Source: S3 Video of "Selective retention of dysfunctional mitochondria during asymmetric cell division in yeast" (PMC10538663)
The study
The authors expose budding yeast (Saccharomyces cerevisiae) to oxidative stress, either by adding hydrogen peroxide (H2O2) to the medium or by making it inside mitochondria, and test how this affects mitochondria and their passage from mother cell to bud.

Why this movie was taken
It belongs to the first experiments, with H2O2 added from outside. Wild-type cells expressing mitochondria-targeted GFP (mtGFP, which labels mitochondria) were kept for 15 min in 0.3 mM H2O2, washed 3 times with medium, then filmed. Companion movies show untreated cells and cells in 0.5 mM H2O2. Fluorescence frames come from deconvolved z stacks (0.5 µm steps), one every 3 min for 90 min, at 30°C, played at 2 time points per second. Transmitted-light (DIC) images were taken at the beginning and end; the first and last frames appear to be these. No clock or scale bar is visible in those two frames.

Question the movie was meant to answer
What do the shape and movement of mitochondria look like over the 90 min after H2O2 is washed out?

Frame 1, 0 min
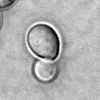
A budding yeast mother cell is growing a daughter, which must receive mitochondria through the bud neck because cells cannot make them from scratch. In unstressed yeast, mitochondria form a branched tubular network beneath the plasma membrane, kept in shape by balanced fusion (Fzo1, Mgm1) and fission (Dnm1). The myosin Myo2, helped by Mmr1 and Ypt11, pulls tubules along actin cables into the bud, while cortical anchors such as Num1 hold a share in the mother. H2O2 crosses membranes and oxidises proteins and lipids; cells answer with catalase, peroxiredoxins and the Yap1 response. This experiment asks what a 15 min pulse, now washed out, does to the network's shape and to its traffic between mother and bud.

The mother is ovoid and smoothly outlined, with no obvious shrinkage or lysis, so the pulse has caused no gross structural damage, though that does not prove viability. Her bud is already more than half her width, so she is well past bud emergence, probably in S to G2/M, when mitochondria would normally already have entered the bud. The bud's reversed edge contrast probably means it lies at a different focal height. Transmitted light does not reveal mtGFP, so mitochondrial shape and inheritance remain unknown here.

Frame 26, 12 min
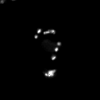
The mother's mitochondria are already broken into separate pieces when mtGFP filming begins: five small, rounded or short bodies and one short, beaded tubule lie around her periphery. In the untreated companion cell the mother instead keeps a few long, smooth tubules. This is the first mtGFP time point, so it belongs to the start of filming; the 12 min label counts the held transmitted-light picture, and times below run from here at 3 min per image. The fragmentation therefore arose by the end of the pulse and washes, not during 12 min of recovery. Fission by Dnm1 has probably outpaced fusion, perhaps because oxidation or a loss of membrane potential impairs inner-membrane fusion through Mgm1. H2O2 fragments yeast mitochondria in other work (PMC13470552), but with no image of this cell before the pulse, the cause rests on comparison. Thin or out-of-plane links could be missed.

The bud already holds a large, compact mitochondrial mass away from the neck, so inheritance had begun, perhaps before the H2O2 pulse. Its position fits Myo2 delivery and Mmr1 retention toward the bud tip, but neither is labelled, and the untreated bud also holds compact mitochondria at times. One fragment sits on the mother's side near the neck, with no visible tubule crossing; a single time point cannot show whether it is moving or stalled. The very faint haze in the mother's interior is too weak to identify.

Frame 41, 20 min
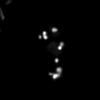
The mother's network loses its last tubule and then stays fragmented: between 0 and 3 min of filming her beaded tubule parts into two bodies, and the shorter piece rounds up by 6 min. Dnm1-driven fission is the likely cause, and this break falls clearly after washout, though a thin bridge below detection is possible. No further break is seen by 9 min. Some fragments now touch end to end, but the pair on the mother's flank has stayed two unequal lobes since 3 min. Fusion should let matrix mtGFP mix and even out, so these are probably contacts or docking without completed inner-membrane fusion, although focus differences could also make them unequal.

The fragment near the neck shifts budward to about the level of the neck but does not clearly enter the bud. The bud's mass keeps remodelling and now has a rounded lobe reaching toward the neck. No mother fragment has disappeared, so this lobe is probably bud mitochondria unfolding, not new delivery. A cell at the field's edge shows a smooth tubule, suggesting that fragmentation varies between cells.

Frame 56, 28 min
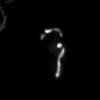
The mother's mitochondria are now recovering from fragmentation, within about 12-18 min of the start of filming: fusion has probably overtaken fission, implying that Fzo1 and Mgm1 work again and that the inner membrane keeps enough potential to fuse. By 12 min the fragments far from the bud line up as a beaded arc, and by 15 min they join the neighbouring piece into one tubule. That tubule is already uneven at 18 min, with a dim end that looks detached, so fission or constriction continues. The flank pair evened out into one body by 12 min, so my earlier docking reading probably caught fusion in progress; this body then rounds up and stays separate, perhaps because it is more damaged.

The fragment near the neck elongates and joins the bud's mitochondria by 15 min, so a tubule now spans mother and bud. Its mother end lengthens away from the bud while the bud's loop straightens, so bud material is probably being drawn out. Continuity is restored, but net delivery to the bud is not shown.

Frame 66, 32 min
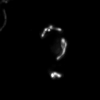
The mother's mitochondria are fusing and dividing at the same time, so recovery is a shift in balance rather than an end to fission. By 21 min the tubule spanning mother and bud has split. Faint cytosolic signal outlines the neck and puts this break inside the bud: the mother's tubule still passes through the neck and ends in a knob within the bud. By 24 min that end has drawn back to about the neck, while the bud's part contracts into a compact mass at its far end. Dnm1 probably made the cut, perhaps helped by opposing pulls from Myo2 in the bud and anchors in the mother. The mother's tubule is now much longer than the fragment that joined the bud, so some bud material may have moved back into her, but mtGFP alone cannot prove it.

The rounded flank body joins this tubule by 21 min and opens into a dimmer loop by 24 min, as expected if matrix mtGFP spreads through fused compartments. It is therefore still fusion-competent, which weakens my guess that it was more damaged. The arc far from the bud becomes beaded, its dim end reconnected, but thin links make full continuity uncertain.

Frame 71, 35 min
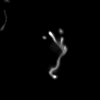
The mother and bud have rejoined their mitochondria after lying apart at 21 and 24 min, so that cut was reversed within about 6 min and the fusion machinery (Fzo1, Mgm1) still works on both sides. One tubule now runs from the mother's flank into the bud. The bud's compact mass has opened into a thinner, dimmer hook with one bright tip, as expected if matrix mtGFP spreads along a shared, extended compartment. The bright tip may be held by a bud anchor such as Mmr1, while the rest stretches toward the mother. Net transfer in either direction still cannot be read from this.

Fission continues in the mother: her beaded arc has broken up, leaving two separate rounded bodies near its former ends. Its middle part has probably swung inward and joined the flank network as the new long branch. That branch is bright at its free end and dim near the junction, so differences in thickness, or contact without full fusion, remain possible. The dim web there may be a sheet or unresolved tubules.

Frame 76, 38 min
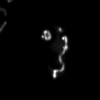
The mother's network divides again: the long branch has separated from her flank within 3 min, and where its bright free end lay there is now a small ring beside the separate rounded body. Fission or detachment at the dim junction probably freed the branch, which then curled up. Its ends may have fused to each other, but an overlapping coil or a swollen, hollow body could look the same. In mammalian cells, loss of membrane potential makes ring-like mitochondria, most of them indented spheres without a true hole (PMC5762872). The untreated companion mother, however, also held a small hollow body for about 6 min before it straightened into a rod, so the ring is not evidence of peroxide damage.

The rest of the flank network has become a beaded tubule along the mother's side, with a bright round body against its end. It still appears to reach into the bud, but narrow, dim points could be constrictions or early breaks. Inside the bud, the tubule has swung to the opposite side while its bright tip barely moved, which strengthens the idea of a tip anchor. The mtGFP at that end is again compact and bright, but this does not establish new delivery.

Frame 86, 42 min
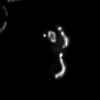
The mother and bud separate their mitochondria a second time, now just on the mother's side of the neck. The break falls near where the joining tubule was already narrow at 30 and 33 min, so that stretch was probably a constriction awaiting Dnm1 scission, perhaps with tension from both sides. By 36 min a clear gap separates the mother's flank tubule from the bud's piece. Faint cytosolic signal outlines the neck and shows that the knobbed end of the bud's piece has passed back through it into the mother's base, so the bud's tubule holds the passage after this cut. The open mesh that the flank tubule formed at 33 min then condenses into a thicker strand, consistent with recoil, and the round body at her far side now touches its end.

The bud's piece becomes thicker and more even while its bright tip mass spreads out. This suggests matrix mixing within the piece; some mother material may also have been kept on the bud side, but brightness alone cannot prove that.

The ring persists but changes shape and pulls away from the small body it touched at 33 min. Its lasting central dimness fits a closed loop or hollow body better than a passing coil.

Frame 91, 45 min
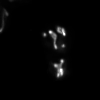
The mother and bud stay disconnected, and mitochondria on both sides draw away from the neck, as expected once a shared tubule is cut and its tension released. The bud's tubule shortens within 3 min into a compact cluster with several arms while its far end hardly moves, which again suits a tip anchor. The arms could be true branches made by fusion or a folded, overlapping tubule.

The mother's flank tubule breaks up: its small end knob stays near the neck, while most of the rest probably retracts to her far side as a short rod beside what was a round body, now hollow-looking. Dnm1 fission probably freed the knob, which may be held by a cortical anchor.

The ring stretches into a narrow loop with a tail toward the neck, either by opening or by having a tubule pulled out, perhaps by Myo2. It may also have joined part of the flank tubule. This reversibility weakens my link between the ring and lasting damage, and a coil is again possible.

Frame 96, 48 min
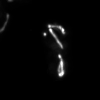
The mother's mitochondria swing back toward fusion and extension, and both sides approach the neck again without visibly rejoining. The narrow loop and its tail become one straight, even tubule whose end lies where the separate neck knob sat; the knob has probably fused with it, though it could have moved and be hidden by overlap. Straightness suggests tension, perhaps Myo2 pulling along an actin cable, or an anchor holding the neck end.

On the mother's far side, the hollow body and rod give way to a beaded arc, so the hollow body was more likely a curled tubule than a swollen, damaged organelle. A bright body at the arc's end nearly touches the straight tubule, but a narrow gap means they are not clearly fused. One small round body still stays apart.

The bud's arms fold into an elongated loop with a knob reaching neckward, while its far end barely moves, again consistent with a tip anchor. The loop could be closed or two overlapping strands.

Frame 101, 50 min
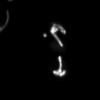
The mother's mitochondria are gathering into one connected-looking system while remaining separate from the bud's. The narrow gap between her straight tubule and the beaded arc has closed, and a bright, lumpy cluster now sits at their junction. Fusion is likely, but the cluster could also be folded or tightly packed tubules. The arc is dimmer and looks double-stranded in places, so material may have moved into the cluster. The tubule stays straight, its neck end drawn back slightly, so an anchor or actin cable may still guide it, but it is not advancing into the bud. The small body remains isolated and looks dimmer, though a focus change could explain that.

In the bud, the loop opens into a single stalk pointing neckward, with two arms spread at the far end. Either one strand was cut or two overlapping strands swung apart, so a stable closed loop is now less likely. The spread arms fit attachment at several sites near the bud tip, probably through Mmr1 and Myo2.

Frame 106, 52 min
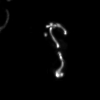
The mother and bud extend their mitochondria toward each other, narrowing the gap to a short dark stretch without visibly rejoining. The bud contributes most: its stalk lengthens until its thin end lies on the mother's side of the neck outlined by faint cytosolic signal, while its two arms draw into a bright mass and small knob near the tip, so part of that material has probably fed the stalk. Its far end again holds its place. Bud mitochondria are thus reaching back into the mother, against the usual direction of inheritance. The mother's end mainly swings sideways into line with the stalk, as if both follow the same actin cables through the neck. Retrograde cable flow, known from other yeast work, could carry the bud's end motherward, or the stalk may simply be unfolding.

The mother's lumpy cluster spreads into a beaded chain with a short branch, so it was probably packed or folded tubule. Her neckward tubule now curves, suggesting less tension, and a narrow dim notch separates it from the chain. That could be constriction, fission or contact without fusion, so the connection I inferred at 45 min is less secure. The small body remains isolated.

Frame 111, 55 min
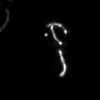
The bud's mitochondria unfold into one tubule that reaches back through the neck into the mother, while the two networks stay disconnected. The bright mass and knob near the bud tip are gone within 3 min, and the tubule is thicker and brighter along most of its length, so the packed material has probably been drawn into it, with mtGFP spreading through a shared matrix. The knob may have fused in, or may lie hidden by overlap. The far end stays near the tip, still compatible with an anchor there, but a bright mass is evidently not needed to hold it.

The bud's neckward end advances slightly and now lies clearly on the mother's side of the constriction seen in faint cytosolic signal. Her own end swings sideways and draws back, so the gap is inside her cell and a little wider. The approach at 48 min has not yet led to fusion.

The mother's beaded chain smooths into an arc, as fusion or relaxation of constrictions would produce. Her neckward tubule now meets it, although contact without fusion remains possible, and a thin, dim stretch leads to the arc's end knob, a possible future fission site. The small isolated body is brighter again, so its earlier dimming was probably focus rather than loss.

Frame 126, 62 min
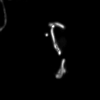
The mother gains tubule while the bud's piece shrinks, and the two then rejoin for a third time and part again, with the breaks now at the neck. By 54 min her tubule reaches the neck and the bud's piece starts just inside the bud; the bud-linked share of the labelled area has fallen from about 43% to 27%. The simplest reading is that the bud segment that had reached into her fused with her tubule and was cut at the neck, so she kept it, although Myo2-driven extension of her tubule with compaction in the bud could look alike. By 57 min one chain seems to run between them, with two strand ends lying side by side on the mother's side, so part of the link may be docking rather than completed fusion. By 60 min Dnm1 scission, or simple separation, leaves a gap at the neck again, and the mother's tubule ends in a double-stranded, meshy stretch.

The bud's tubule shortens and folds into a broad, dimmer cluster, its far end still near the tip as if anchored.

In the mother, the arc's end knob merges into the arc by 54 min, so its thin stretch was not a coming fission site. A dim notch now interrupts the arc near its junction. The small body stays isolated.

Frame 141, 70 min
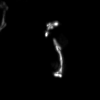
The mother and bud rejoin their mitochondria a fourth time, and the next break falls inside the mother rather than near the bud. By 63 min her tubule passes through the neck well into the bud, probably by joining the bud's stalk, while only a narrow gap separates it from the compact mass near the bud tip. That gap closes by 66 min. A second strand peels away in the mother, so the meshy stretch at 60 min was probably two tubules lying side by side.

By 69 min the tubule has parted on her flank, probably by Dnm1 scission. The bud-linked piece now includes a long stretch that had been connected to her network, its mother end dim and partly hooked. The bud mass is brighter, which could mean delivery or compaction. Myo2 pull could favour the bud, while the mother keeps a lumpy cluster at the pole far from the bud. In other yeast work Mfb1 holds mitochondria at that pole, with a minor share for Num1 (PMC4742906); neither is labelled here.

The small isolated body touches the tubule at 66 min, then appears larger, brighter and faintly linked to the cluster, so it has probably fused after long separation.

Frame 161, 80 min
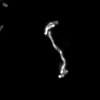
The mother and bud keep exchanging mitochondrial connections, and both fusion and fission still act within minutes. By 72 min the break on the mother's flank has closed, so the long stretch that went with the bud was not permanently lost to her. By 75 min only a faint thread remains close to the neck. By 78 min a clear gap lies deeper in the mother, and the bud-linked tubule now reaches through the neck into her. The thread therefore either broke and rejoined farther back or was drawn motherward before the tubule parted. Constriction followed by Dnm1 scission is likely, but a thinned link could fall below detection. By 81 min one tubule again runs into the bud; if truly continuous, the neck is still open and cytokinesis is incomplete.

The mother's lumpy cluster smooths into a forked, double-stranded arc, as fusion or unfolding would produce. The spanning tubule now lies beside this arc's end across a cleft too narrow to tell docking from fusion.

The bud's compact mass becomes two round bodies, then a small end knob, then several arms, so its brightness at 69 min probably reflected compaction more than delivery. Its end stays near the tip, still consistent with anchoring.

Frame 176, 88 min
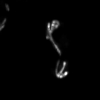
The mother and bud keep their shared tubule a few minutes more and then part again, still exchanging connections at the end of the 90 min. At 84 min the spanning tubule meets the mother's arc, but only through a dim junction, so docking and fusion still cannot be told apart. The arc meanwhile becomes beaded, and a round body lies apart at its far end. By 87 min the long tubule has split inside the mother, probably by Dnm1 scission, leaving the bud-linked piece reaching through the neck into her.

By 90 min the gap lies at the neck. Either Myo2 drew the mother's tubule budward while the bud's piece contracted, or she regained part of that piece through fusion and recutting. The bud's tubule now folds into unequal arms pointing neckward from a bright, beaded base that stays near the tip, again fitting an anchor there.

The mother's separate pieces at 87 min become a fork at 90 min, so refusion is likely, although overlap is possible. Her new ring-like end could be a coil or a small mesh, and after the earlier rings opened, it is weak evidence of damage.

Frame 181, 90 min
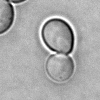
The mother and daughter have come through the 90 min after washout intact and still attached. Both outlines are smooth, with no lysis or collapse, which fits the continued mitochondrial movement but does not prove that either cell can divide again. The bud is now nearly as wide as the mother, so it has probably grown, although focus differences blur its size.

These outlines place the last mtGFP break at the neck. In the final mtGFP image the mother's tubule therefore ran through her to the neck, and the bud's bright base lay near its tip, which supports a tip anchor.

Mitochondria still passed through the neck at 87 min, so cytokinesis was probably incomplete until late. Whether H2O2 delayed division cannot be told from this cell. The lack of a new bud is weak evidence: in a control movie of this study, a large attached pair, already well grown at its start, also showed no new bud for about 105 min, though in another strain and medium. No nuclear marker was used. Mitochondrial fusion and traffic recovered, but net inheritance remains unmeasured.

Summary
Budding yeast balance mitochondrial fusion (Fzo1, Mgm1) against Dnm1 fission, while Myo2 and anchors share the network between mother and bud. Times here count 3 min per mtGFP image from the first one (frame 26, labelled 12 min because the opening still is held). After the H2O2 pulse, the mother's mitochondria were already in fragments at 0 min and one tubule was still breaking by 3 min, while the bud already held a compact mass. From about 12 min fusion gained ground: fragments formed an arc, and by 15 min one had joined the bud's mitochondria. This was a shift in balance, since breaks continued. Mother and bud split by 21 min, rejoined by 27, split by 36, and stayed apart until 57, when they apparently relinked. They then parted and reconnected several times, last appearing joined at 81–84 min and apart at 87–90. Breaks fell at the neck, in the mother or in the bud, and bud tubules several times reached back through the neck into the mother. Single tubules changed within 3 min into loops, rings and chains and back. The bud's mass unfolded neckward and refolded, while its far end usually stayed near the tip, as an anchor would hold it. Both cells were intact and attached at 90 min.

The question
The movie answers largely, for one cell. Mitochondria are fragmented at the start (0–9 min), then recover tubular form from 12–18 min while still dividing (24, 36 and 60 min). They remain mobile: tubules extend, swing and retract in both compartments, and repeatedly link and part. H2O2 therefore did not permanently block fusion or movement. The companion movies support peroxide as the cause of the fragments: an untreated mother keeps long, smooth tubules throughout 30 min, and cells in 0.5 mM H2O2 go from mostly tubular to fragmented and stay so to 30 min. This cell itself has no pre-treatment mtGFP image. The untreated cell also links and parts its mother and bud tubules, compacts its bud mass and forms a passing hollow body, so those behaviours are not signs of stress. Net inheritance stays unresolved: the bud's share of mtGFP signal wandered between about 30 and 50% with no clear trend, and mtGFP gives no direction of transfer across a fused tubule.

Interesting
1. Mother–bud breaks were not confined to the neck. About four fell there; others left the mother's tubule inside the bud (21 and 63 min) or the bud's tubule inside the mother (36, 69, 78 and 87 min). In yeast without added peroxide, the inherited tubule is usually cut at the bud neck (PMC10703421). Shifting cuts could hand segments either way: between 51 and 54 min the mother apparently kept a bud segment. I am moderately sure of the positions, placed from faint cytosolic outlines, and less of the transfer. A neck marker (septin), Dnm1 imaging and photoconversion of mother mitochondria would test both.

2. One small body, after touching a ring at 30–33 min, stayed apart from 36 min until it apparently fused at 66–69 min, while its neighbours fused repeatedly. It may have been depolarised and then repaired, or simply tethered away from partners. Confidence is low, from one example. A membrane-potential dye with matrix roGFP, imaged in many cells, would distinguish these.

3. The cell began well budded, yet showed no new bud at 90 min, and a tubule still crossed the neck at 87 min. H2O2 may delay mitosis or cytokinesis, but confidence is low: a large attached pair in the study's L-alanine control also went about 105 min before a new bud appeared, in another strain and medium. Nuclear, spindle and Myo1 ring markers, with matched untreated controls, would decide.

